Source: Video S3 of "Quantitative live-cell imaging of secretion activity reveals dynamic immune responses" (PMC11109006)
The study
The authors develop a fluorescence immunoassay read by TIRF microscopy to follow cytokine secretion from single living cells. Cells sit in open-topped wells about 80 µm wide; the glass bottom carries capture antibodies, and fluorescent detection antibodies in the medium label captured cytokine.

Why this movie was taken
To follow group 2 innate lymphoid cells (ILC2s), freshly sorted from healthy human donors' blood, without prior expansion in culture. They were stimulated with IL-2 and IL-33; whether TSLP was also added to these wells is not stated. Three wells are shown side by side, in three rows. Top: bright field. Middle: deconvoluted secretion signal, a calculated estimate of secretion at each time. Bottom: cumulative secretion signal, everything captured since the start. Green is IL-5, magenta IL-13, overlap white. Colour marks cytokine captured on the well floor, not the cells themselves. Frames are about 1 h apart; the printed clock runs from 0.4 to 111.4 h. Scale bar 50 µm.

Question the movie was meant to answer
When and where is each cytokine secreted over several days of stimulation, and what do the cells in each well do meanwhile?

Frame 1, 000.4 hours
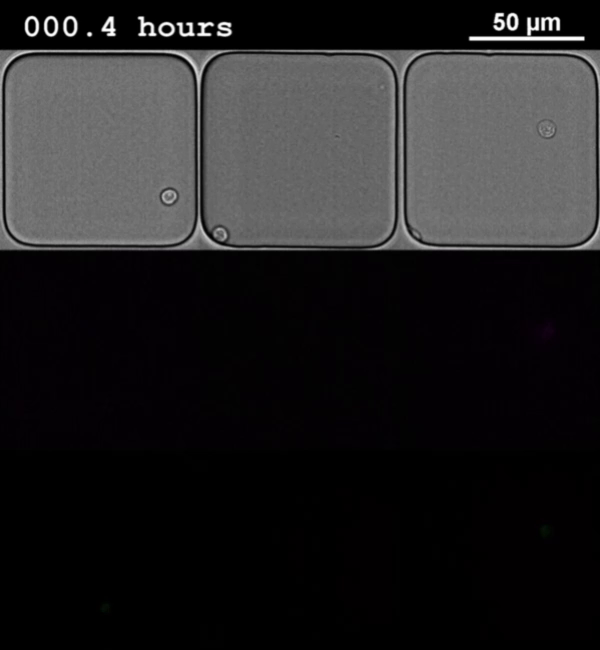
ILC2s are innate lymphocytes without rearranged antigen receptors; they respond instead to tissue cues. IL-33, an alarm signal from damaged barrier cells, acts through ST2 and MyD88 to NF-κB and MAP kinases, while IL-2 acts through STAT5 to support survival, growth and division. In other work, these pathways together with GATA3 drive transcription of IL5 and IL13, whose products recruit eosinophils and promote mucus production. Newly made cytokine leaves through the secretory pathway, and here the antibody-coated floor captures it near the cell before it diffuses away. The experiment asks how long each fresh cell takes to start, whether it releases IL-5 and IL-13 together, and whether secretion accompanies growth, movement or division.

At 0.4 h the cells still look quiescent: each well holds one clear, round cell about 8 µm across, the size of a resting lymphocyte, without spreading. A small object in the corner of the right well could be another cell or debris. The floors are almost bare. The right-hand cell overlies a trace of signal, but the calculated rate suggests IL-13 while the cumulative signal suggests IL-5, and another faint IL-5 spot in the left well lies away from its cell. These are probably background or cell autofluorescence, so I would not call secretion yet.

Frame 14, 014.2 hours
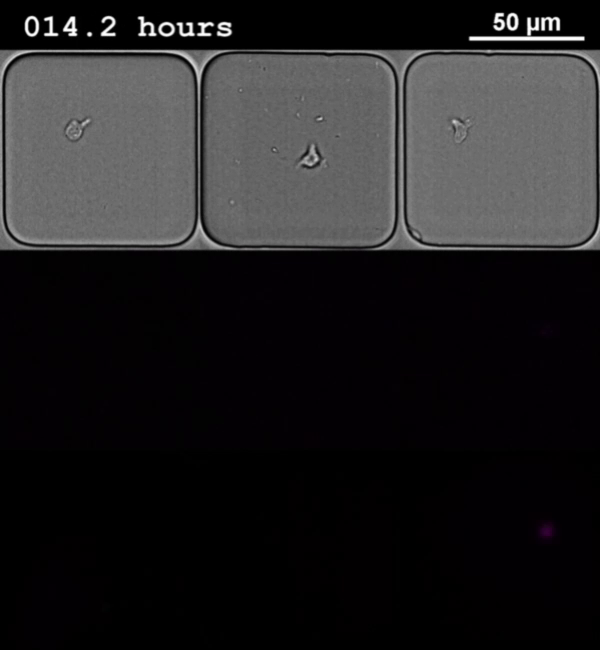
The ILC2s have gone from resting to crawling, while sustained secretion has not begun. Each well still holds one cell of about its original size, now with an irregular front and, in the left cell, a narrow tail resembling a uropod. This polarity implies a reorganised actomyosin cortex. The left cell had already crossed its well by 2.5 h, whereas the others stayed put until about 5 h. Settling, adhesion and cytokine stimulation could all contribute to the start of movement.

The right cell left an IL-13 spot where it first sat. The calculated rate peaked near 1.5 h and was spent by 4.7 h, and the spot stayed after the cell moved away, so autofluorescence now looks unlikely there; the faint IL-5 traces, by contrast, fade away. A small early IL-13 release fits, perhaps from pre-existing transcripts, but the spot is no wider than the cell, so nonspecific antibody or membrane left on the floor remains possible. The left cell also leaves a very faint IL-13 haze where it sat near 12 h, when briefly compact; this persists after it departs, consistent with a small pulse. Neither cytokine accumulates broadly, so full effector output probably still awaits transcription and growth.

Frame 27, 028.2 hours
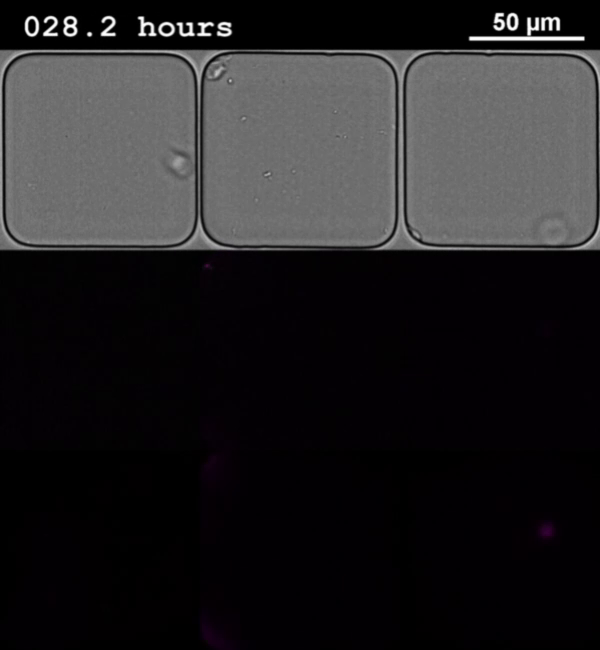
The middle ILC2 has released IL-13 in a low-level episode of a few hours while patrolling its well. The calculated rate at each time matches the capture gained in the following hour. It rises faintly at 18.7 h, is strongest from 19.8 to 22.9 h as the cell shuttles along one wall between two corners, and is nearly spent by 25 h; at 28.2 h only a pinpoint remains near the cell. Captured IL-13 now lines that side of the well, deposited along the cell's route, and has almost stopped increasing. A lag of roughly 19 h fits slow build-up of transcription and secretory capacity, though stimulation timing before the clock is unknown. IL-5 is not evident, so release looks IL-13-first, unless IL-5 is below detection.

The left cell adds no clear new deposit. The right cell stretches at 24 h over a weak IL-13 trace that hardly accumulates; its early spot simply persists. All three cells roam, sometimes defocused, probably climbing walls or detaching, so floor capture may underestimate secretion. No division is visible.

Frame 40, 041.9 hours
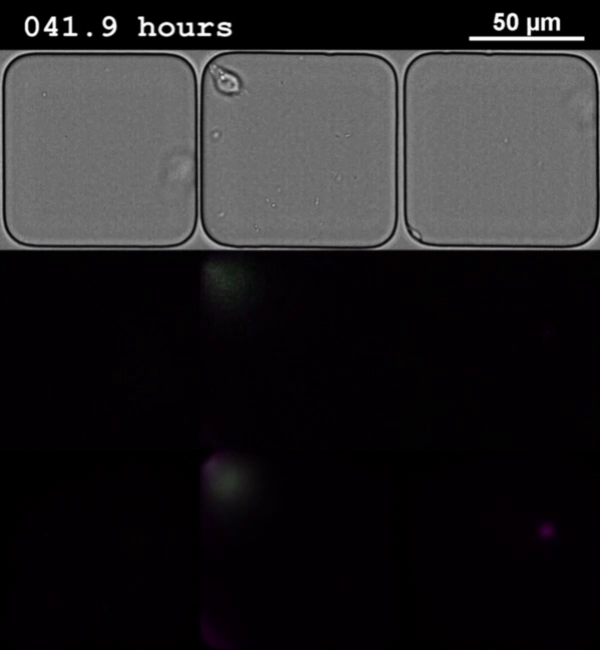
The middle ILC2 has moved from weak, IL-13-dominant release to sustained secretion of both cytokines. After a lull, the calculated rate rises at 34.5 h with IL-5 and IL-13 overlapping, peaks at 36.6 h leaning toward IL-5, and continues at a somewhat lower level to 41.9 h. Captured IL-5 and IL-13 now build a halo beneath the cell, spreading beyond its body because some molecules diffuse before capture; the older IL-13 deposit still edges the corner.

This cell has also stopped patrolling: it stays near that corner, enlarges and becomes a tapered body roughly 11 µm wide. Growth probably supplies the ribosomes and secretory membranes that sustained output needs. IL5 and IL13 are neighbouring genes, GATA3-regulated in other work, so the later IL-5 could reflect slower activation of IL5 or a detection threshold. Blood ILC2s given IL-2, IL-33 and TSLP in other work also moved about and produced both cytokines gradually over 48 h (PMC10509846).

The other two cells remain motile without new clear deposits. The right one is sharply focused on the floor at 39.8 h yet leaves none, suggesting that it is genuinely quiet then, whereas the left cell's defocus leaves its silence less certain.

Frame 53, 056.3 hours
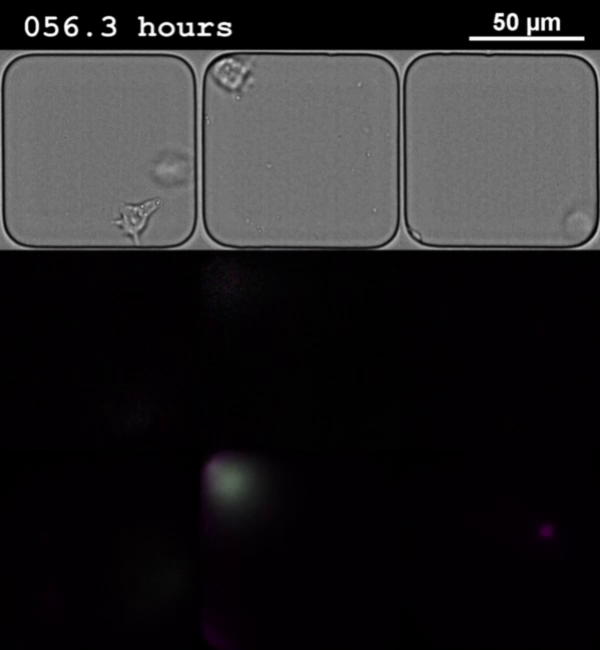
The left ILC2 has probably divided, and one of the resulting cells has begun weak secretion. A single defocused cell sits by the wall until 48.2 h; by 49.8 h a second lies beside it, and this one crawls away across the floor with branching protrusions while the other stays at the wall. Mitosis itself is not seen, so entry over the open top is possible, but IL-2-driven division fits the timing. From 52.0 h a faint calculated signal follows the crawling cell, and a weak, IL-5-leaning haze accumulates along its path.

The middle cell's secretion wanes: its rate falls after about 48 h to a weak, mixed or slightly IL-13-leaning signal, and its halo brightens little after 49.8 h. Part of that remaining signal could be slow labelling of cytokine already captured. Yet the cell keeps growing, to roughly 15 µm with ruffles, so growth and output are separable. Transcriptional feedback or local saturation of capture sites could explain the decline.

The right cell crawls on the floor at 42.9-44.0, 47.1-48.2 and 52.0 h without a new deposit, reinforcing that it is quiet.

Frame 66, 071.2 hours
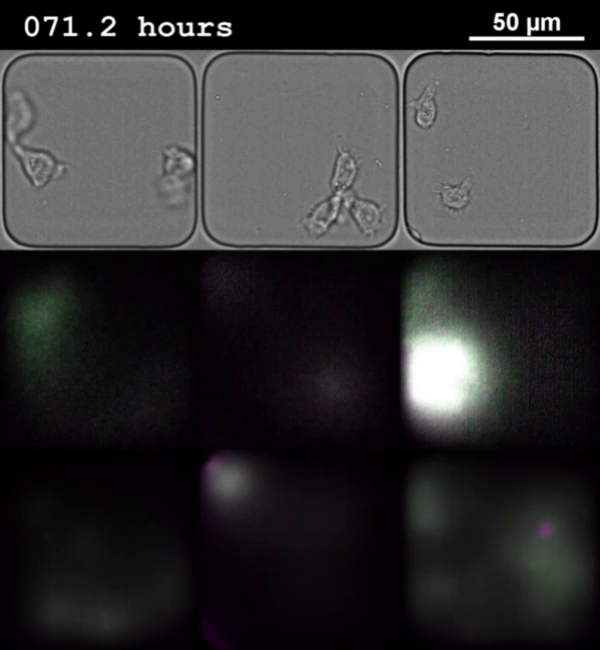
The right ILC2, silent through 56 h, has switched on strong secretion of both cytokines. Its calculated rate appears by 60.5 h, peaks near 63.8 h with IL-5 and IL-13 overlapping, and almost stops by 67.0 h. A second, defocused cell lies beside it by 68.0 h, so the founder probably divided around this lull. Output then resumes: at 70.1 h each cell has a strong secretion site of its own, and by 71.2 h, as the two converge, one site saturates. The probable sisters thus restart together, differing only modestly.

The other groups also divide. The middle cell rounds up at 58.4 h and is two by 59.5 h; both daughters are smooth spheres about 15 µm across at 70.1 h and give three or four cells by 71.2 h, a nearly synchronous second division about 12 h after the first. The left crawling cell rounds at 60.5 h and is an abutting round pair at 61.6 h, also about 12 h after its probable birth; with the wall cells the group is now four. This rhythm fits IL-2-supported cycling, although furrows fall between images. New pairs stay linked tip to tip, through bridges or contacts. The left pair releases mostly IL-5; the middle group is nearly silent.

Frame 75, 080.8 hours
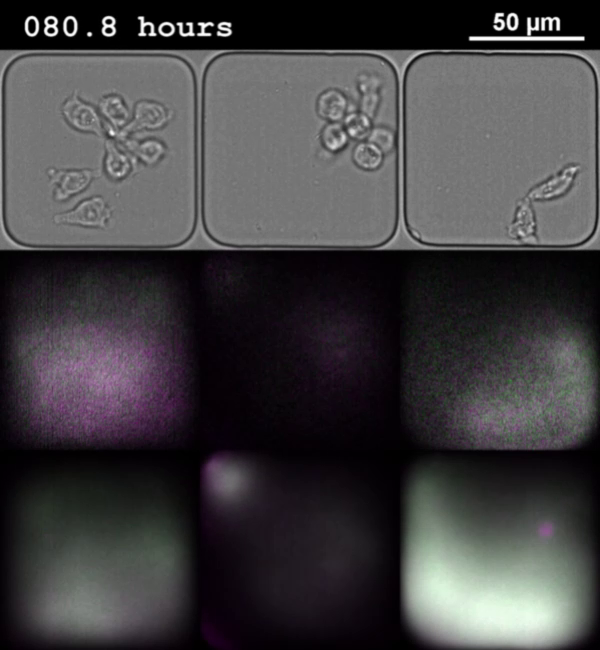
The right pair of ILC2s has passed through a strong burst that has now subsided. Calculated IL-5 and IL-13 stay saturated until about 75.5 h, weaken from 77.6 h and become diffuse by 80.8 h. Both cytokines accumulate heavily along the pair's route. Still only two cells are visible, so their decline could reflect feedback on transcription, depleted secretory cargo or saturated capture sites.

The other groups multiply instead. The left group reaches roughly seven or eight by 75.5 h; the middle group holds at four until 79.8 h, when two cells round up, and shows about six by 80.8 h, some 10 h after its previous division. This fits rapid IL-2-supported cycling. The middle group remains nearly silent, so proliferation does not predict output. On the left, total output climbs steadily: at 75.5-76.5 h IL-5 lies near two separate cells and IL-13 nearer a rosette; after the group closes up at 77.6 h it becomes an IL-13-leaning mixture, suggesting divergent states among probable relatives. By 80.8 h the left well's rate matches the right well's.

Rosettes join by tapered, uropod-like tails, then break up and reform with changing membership, favouring adhesive contacts over persistent cytokinetic bridges.

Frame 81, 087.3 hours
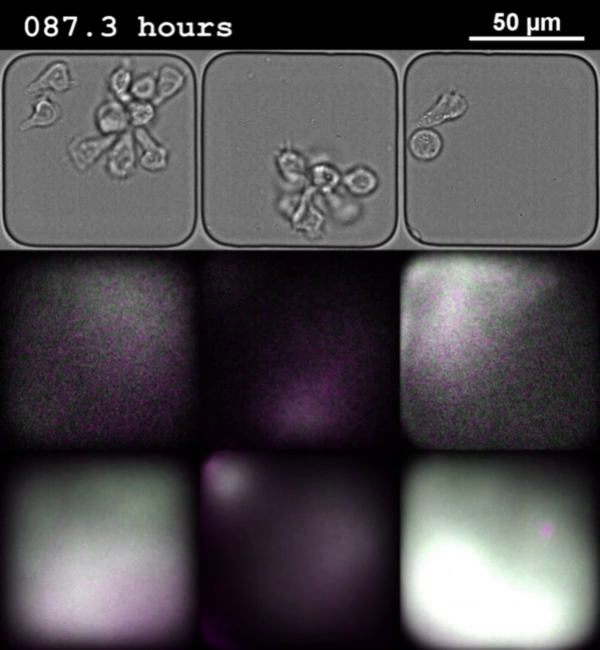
The right pair of ILC2s has resumed secreting both cytokines, so their release is intermittent rather than a single burst, although local capture-site saturation could exaggerate the lull. Calculated output is about twice as strong beneath one cell as near the other at 83.0 h, marks both at 84.1 h, is strongest near the upper, probably the second, cell at 85.2 h and is similar beneath both at 86.2 h. The lead thus seems to pass between probable sisters, which fits asynchronous pulses better than a fixed high and low secretor. At 87.3 h one cell rounds to about 14 µm; this may be mitotic entry, which restrains secretion in other mammalian cells, and its local peak fades, yet the well's total rate does not fall. Division is unseen.

The left group reaches about ten cells. IL-5-leaning output lies near cells outside the rosette and IL-13-leaning output near the rosette until about 84 h, supporting divergent states. A last strong focus of both cytokines appears at 86.2 h; the rate then drops by about a third and spreads evenly.

The middle group, eight or nine cells from 81.9 h, is no longer nearly silent: a weak IL-13-leaning rate follows it and strengthens by 87.3 h. Its rosette persists while moving, so clustering does not prevent migration.

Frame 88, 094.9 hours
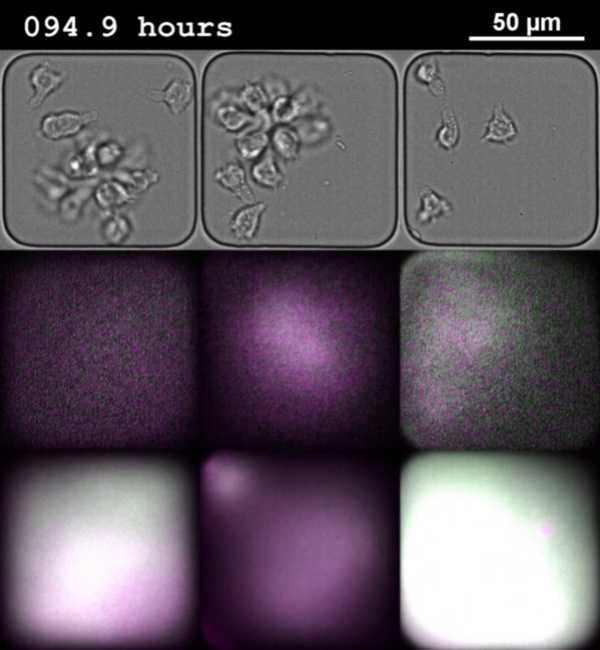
The right ILC2s divide while the group keeps secreting. Two cells become three by 88.4 h and four by about 89.5 h, roughly 20 h after their own founder's probable division, so the rounded cell was probably in mitosis, though cleavage is not seen. Mitosis does not interrupt the group's output: calculated IL-5 and IL-13 are highest at 89.5-91.6 h, then split at 92.7 h into sites near the left-hand group and the lone cell, suggesting more than one descendant secretes. By 94.9 h the sites have blurred and the rate is only slightly lower, so this episode is softening rather than over.

The middle group has moved from weak to sustained, IL-13-dominant secretion. The rate strengthens from about 90.6 h and follows the roaming rosette, while captured IL-13 spreads across the floor. Several cells round up at 90.6-91.6 h, about 10 h after the previous round, and the group reaches about ten, consistent with further division. Its IL-13 bias recalls the founder's first release, perhaps an inherited transcriptional state.

The left group, about thirteen at 92.7 h, still reforms rosettes. Its output has lost local foci but not stopped: spread over the whole floor, it still adds both cytokines with an IL-13 bias, and over these hours captures more IL-13 than the middle well.

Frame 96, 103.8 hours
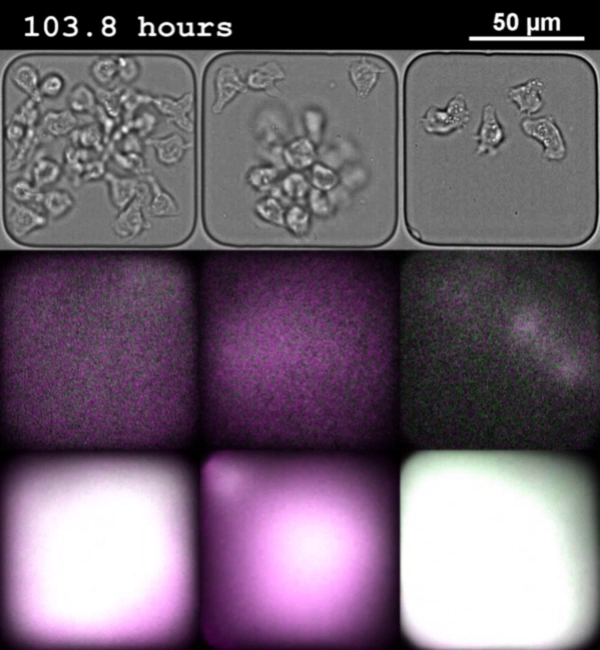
The three ILC2 groups now differ sharply in how growth relates to output. The left group roughly doubles to more than twenty crowded cells, probably through continued IL-2-supported division. Its calculated rate is diffuse and IL-13-leaning; summed over the well it is about as large as the middle group's at 103.8 h, so each cell releases less on average.

The middle group, now about a dozen cells or slightly more, sustains IL-13-dominant release. Its rate is strongest beneath the rosette until about 99 h, then spreads and weakens slightly. Captured IL-13 rises steeply and captured IL-5 roughly doubles, so the whitening centre reflects real IL-5 co-secretion. One rosette cell is smooth and round at 102.7 h, perhaps entering mitosis.

The right group stays at four motile cells, and its output falls by 98 h to weak local release of both cytokines. Even so, four cells produce more than half the total IL-13 rate of either crowded well, the highest output per cell. Signal appears near the lowest cell at 100.5-102.7 h. At 103.8 h, two spots flank the right-hand cells, probably laid down as they move on. These new spots show that capture is not exhausted, but partial saturation may still mask secretion elsewhere.

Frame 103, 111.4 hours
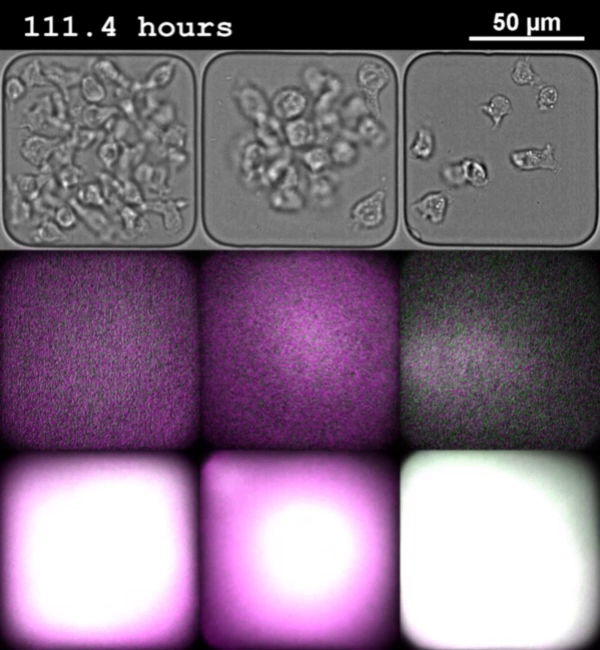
The right ILC2s complete another round of division while some descendants keep secreting. Four cells become five at 104.9 h, six by 106 h, including an abutting round pair, and about eight by 109.3 h. This is roughly 16-20 h after the previous doubling, a slower cycle than the roughly 10-12 h between the early divisions of the other groups; cleavage is again unseen. The calculated rate of both cytokines rises beneath their cluster at 106 h, then shifts to cells near the left wall at 107.1-109.3 h before becoming diffuse. Cells near the upper right corner add little, even though capture there looks less saturated, so probable sisters still differ in output.

The middle group grows to perhaps 16-18 cells. Its IL-13-dominant release continues beneath the rosette and reaches its highest level, and the paler centre of the calculated rate at 104.9-109.3 h supports some IL-5 co-secretion. The left cells now crowd nearly the whole floor; their rate is evenly spread and IL-13-leaning, nearly as large in total as the middle group's but small per cell.

From single founders, then, proliferation, output per cell and cytokine balance have diverged: the largest group has the least output per cell, and the smallest the most.

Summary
ILC2s convert IL-33 and IL-2 signals, known from other work to act through NF-κB/MAP kinases and STAT5, into cytokine transcription, growth and division. At 0.4 h each well holds one clear, round, resting-size cell; by 14 h all three crawl. The middle cell releases weak IL-13 at about 19-24 h, then IL-5 and IL-13 together from 34.5 h as it enlarges. Apart from tiny early IL-13 traces, the left and right cells remain quiet until about 52 and 60 h. Probable divisions begin near 49 h on the left, 59 h in the middle and 67 h on the right. The right pair secretes both cytokines intensely around 70-76 h, then intermittently through 111 h. Left descendants first release IL-5-leaning output, then an IL-13-leaning mixture that spreads evenly as they multiply. The middle group is nearly silent at 71-81 h, then sustains IL-13-dominant release from about 91 h. By 111.4 h the left cells fill their well, the middle group numbers perhaps 16-18 and the right about eight. Total output has become roughly similar between wells, so output per cell, cytokine balance and proliferation have diverged.

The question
The movie answers partly. It clearly shows delayed, variable onset and local, episodic secretion beneath moving cells: the middle cell at 41.9 h secretes while the other two appear quiet, and the right pair bursts at 71.2 h. Meanwhile cells crawl, enlarge, multiply and form rosettes (94.9 and 111.4 h). IL-5 and IL-13 often overlap, but the middle group favours IL-13 and the left shifts from IL-5 toward IL-13. Each calculated-rate image covers the hour until the next one, so fast crawlers may have moved off by the time they release. Assigning secretion to single cells fails once groups crowd; climbing cells escape floor capture, and saturated capture sites may hide later release. Cleavage is unseen, and three wells cannot give population frequencies.

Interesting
1. Output per cell falls as clone size rises. At 103.8-111.4 h the crowded left group's total rate is similar to that of the middle group, while four to eight right cells, dividing every 16-20 h rather than roughly 10-12 h, release several-fold more IL-5 per cell than the left. Founder programming, a trade-off between cycling and secretion, IL-33 depletion or cytokine uptake could explain this. Confidence: moderate for the difference, low for cause. Test: replenish stimuli, renew capture surfaces and sequence clones.

2. Probable sisters secrete out of step. Both right-hand cells release strongly at 70.1 h, but at 83.0 h one leads and by 85.2 h the lead seems to have passed to the other; at 107-109 h only some of the descendants are active. Bursting transcription or asynchronous cycles fit better than a fixed unequal inheritance. Confidence: moderate for the asynchrony, low for mechanism. Test: track divisions with a membrane dye and live IL5/IL13 reporters.

3. Motile cells form rosettes with tapered tails pointing inward (71.2, 94.9 h), then exchange members. Uropod adhesion through LFA-1-ICAM-1 is plausible, since IL-33-activated mouse lung ILC2s express both (PMC7662114); LFA-1 binding to stromal ICAM-1 aided mouse ILC2 growth in one study (PMC6719433), but LFA-1 was dispensable for proliferation and cytokines in the lung (PMC7662114). Incomplete separation after division may contribute early. Confidence: high for rosettes, low for function. Test: block LFA-1, image adhesion molecules and compare secretion and division.

